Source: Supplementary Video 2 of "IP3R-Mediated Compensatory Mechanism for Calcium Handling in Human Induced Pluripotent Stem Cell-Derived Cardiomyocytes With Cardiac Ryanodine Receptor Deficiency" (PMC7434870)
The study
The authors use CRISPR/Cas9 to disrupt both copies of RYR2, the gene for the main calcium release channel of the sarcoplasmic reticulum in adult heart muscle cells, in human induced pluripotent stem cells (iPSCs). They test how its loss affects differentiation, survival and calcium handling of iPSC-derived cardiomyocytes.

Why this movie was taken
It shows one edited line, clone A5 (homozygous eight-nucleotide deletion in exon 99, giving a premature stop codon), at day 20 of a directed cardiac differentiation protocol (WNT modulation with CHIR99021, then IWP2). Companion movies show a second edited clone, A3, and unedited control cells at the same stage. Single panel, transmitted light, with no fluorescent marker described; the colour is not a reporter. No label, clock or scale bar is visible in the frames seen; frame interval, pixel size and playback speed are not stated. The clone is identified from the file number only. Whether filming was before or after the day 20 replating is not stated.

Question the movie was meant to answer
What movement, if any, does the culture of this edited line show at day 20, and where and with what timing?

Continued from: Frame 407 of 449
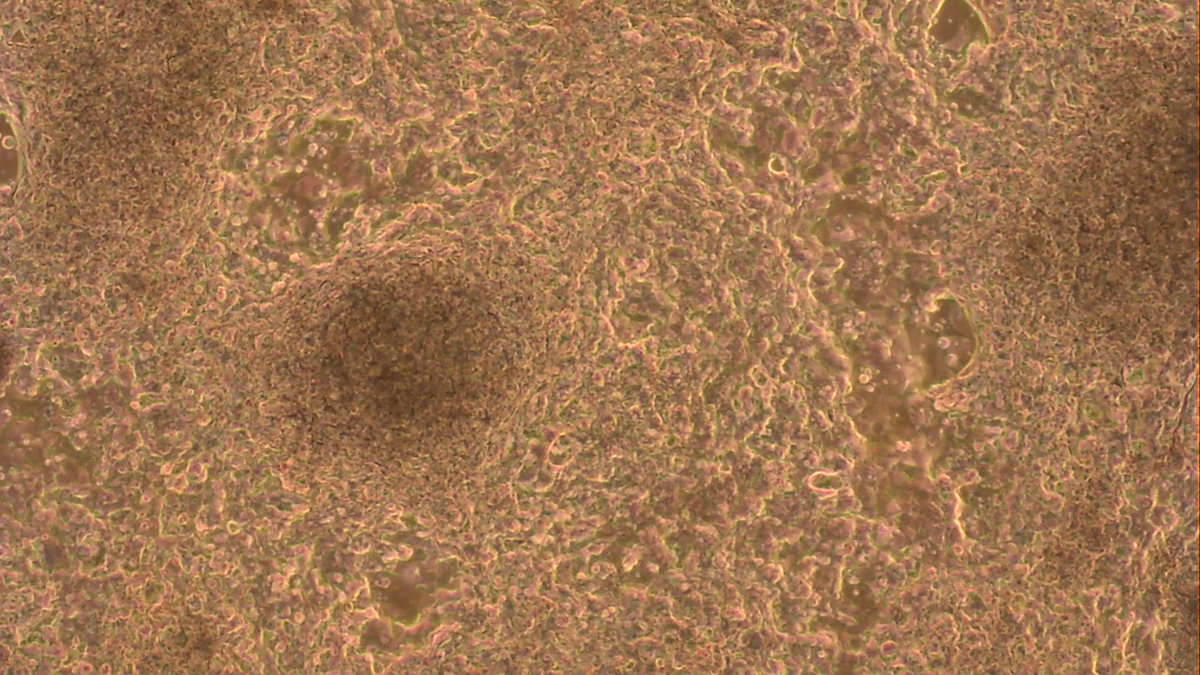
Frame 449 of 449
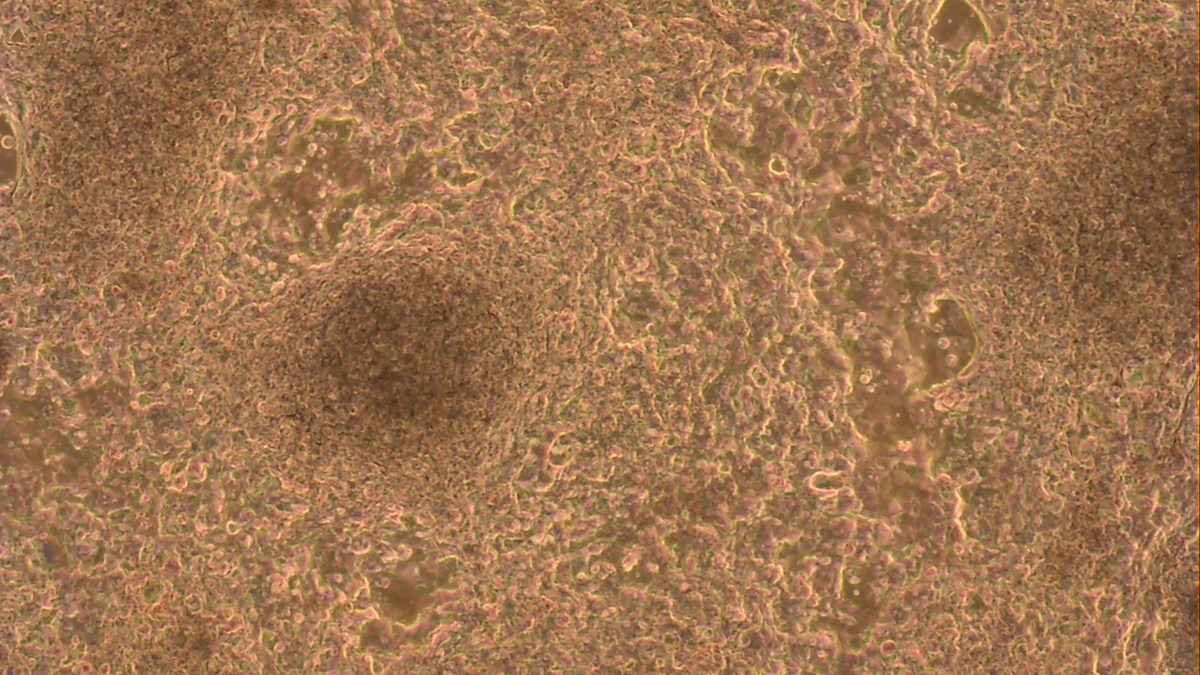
The edited culture contracts once more in full and ends as the next contraction is building. The far margin is pulled outward to a peak near frame 420, as far as in earlier beats, and the marginal round body is cut off. The dense mass across the strip follows near frame 428, and both have recoiled by about frame 436. By frame 449 the margin has begun its slow outward creep again, the strip's cells are edging toward the opposite mass, and the compact mound is slightly stretched, just as before every earlier stroke.

Over the whole movie the tissue makes 13 complete beats, one every 33 to 34 frames, and returns to the same position after each, which argues against contracture, creep or detachment. The beats are regular and they travel from the far margin across to the opposite side. Some cardiomyocytes in this line therefore probably pace themselves, conduct, contract and relax without functional RYR2, perhaps through surface calcium entry. The movie cannot show the calcium source or the force.

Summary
This RYR2-edited culture contains cardiomyocytes that very probably pace themselves, conduct, contract and relax. It makes 13 beats, one every 33 to 34 frames, with the far margin beyond the compact mound peaking near frames 19, 52, 85 and so on to 420. Each beat crosses the field in the same order: far margin, sheet beside the mound, mound, sheet past the end of the cell-poor strip, and last the dense mass across the strip, about seven frames after the margin. The dense tissue beside the marginal gap is first stretched and then shortens by about 2 percent in area, so this is probably a conducted contraction, not only elastic lag. The compact mound is stretched by about 2 percent and seems mostly a passive load.

Normally, calcium entering through L-type channels opens RYR2, which releases the larger store. Without it, surface entry probably drives the myofilaments, perhaps with IP3-receptor release, while sodium-calcium exchange and SERCA clear the calcium. These routes are inferred, not seen. The tissue kept its mounds, gaps and strip through frame 449, without lasting creep or contracture.

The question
The movie answers clearly on movement, place and timing: small, regular, reversible beats on both sides of the culture, with the middle sheet and the strip moving least. The largest shifts are roughly a third of a round body's width, and their size barely changes from first beat to last. The far margin is strongly displaced for about a quarter of each cycle. Frame 449 is not rest: the slow build toward the next beat has begun. The rate in seconds is unknown; at 25–30 frames per second in real time it would be about 45–54 beats per minute.

The companion movies also show regular beating: about every 55 frames in clone A3 and every 46 in the control. Nearly all of the control field moves by more than two pixels (92 percent of patches, against 62 percent here and 70 percent in A3). These are single fields with unknown scale and frame rate, so they cannot show that force or rate differs. The movie cannot show the calcium source or prove loss of the protein.

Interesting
First, the beat interval varies by no more than about a frame. Mouse stem-cell-derived cardiomyocytes lacking RYR2 beat more slowly but persist, and need sodium-calcium exchange [PMC6042741]. Human cells with a calcium-insensitive RYR2 beat arrhythmically [PMC11674951]. A membrane pacemaker might suffice here. I am confident of the regularity, not the mechanism. Blocking HCN, L-type channels or IP3 receptors separately, with calcium imaging, would test it.

Second, each beat starts slowly. Before the quick stroke the margin creeps outward, the flank of the opposite mass shortens by about 1 percent and the strip is drawn toward it. In moving patches the typical rise takes about 7 frames here, against 2 in A3 and 3 in the control. A slow diastolic calcium rise, slow calcium entry or contraction outside the view could explain it. Because A3 is also edited and rises fast, RYR2 loss alone is a weak explanation. Matched frame rates and calcium imaging would separate these.

Third, both edited fields have gaps holding round bodies, while the control field is a continuous sheet. This could reflect poorer survival or attachment without RYR2, or simply the field chosen. Confidence is low; cell counts and death markers over many fields would test it.

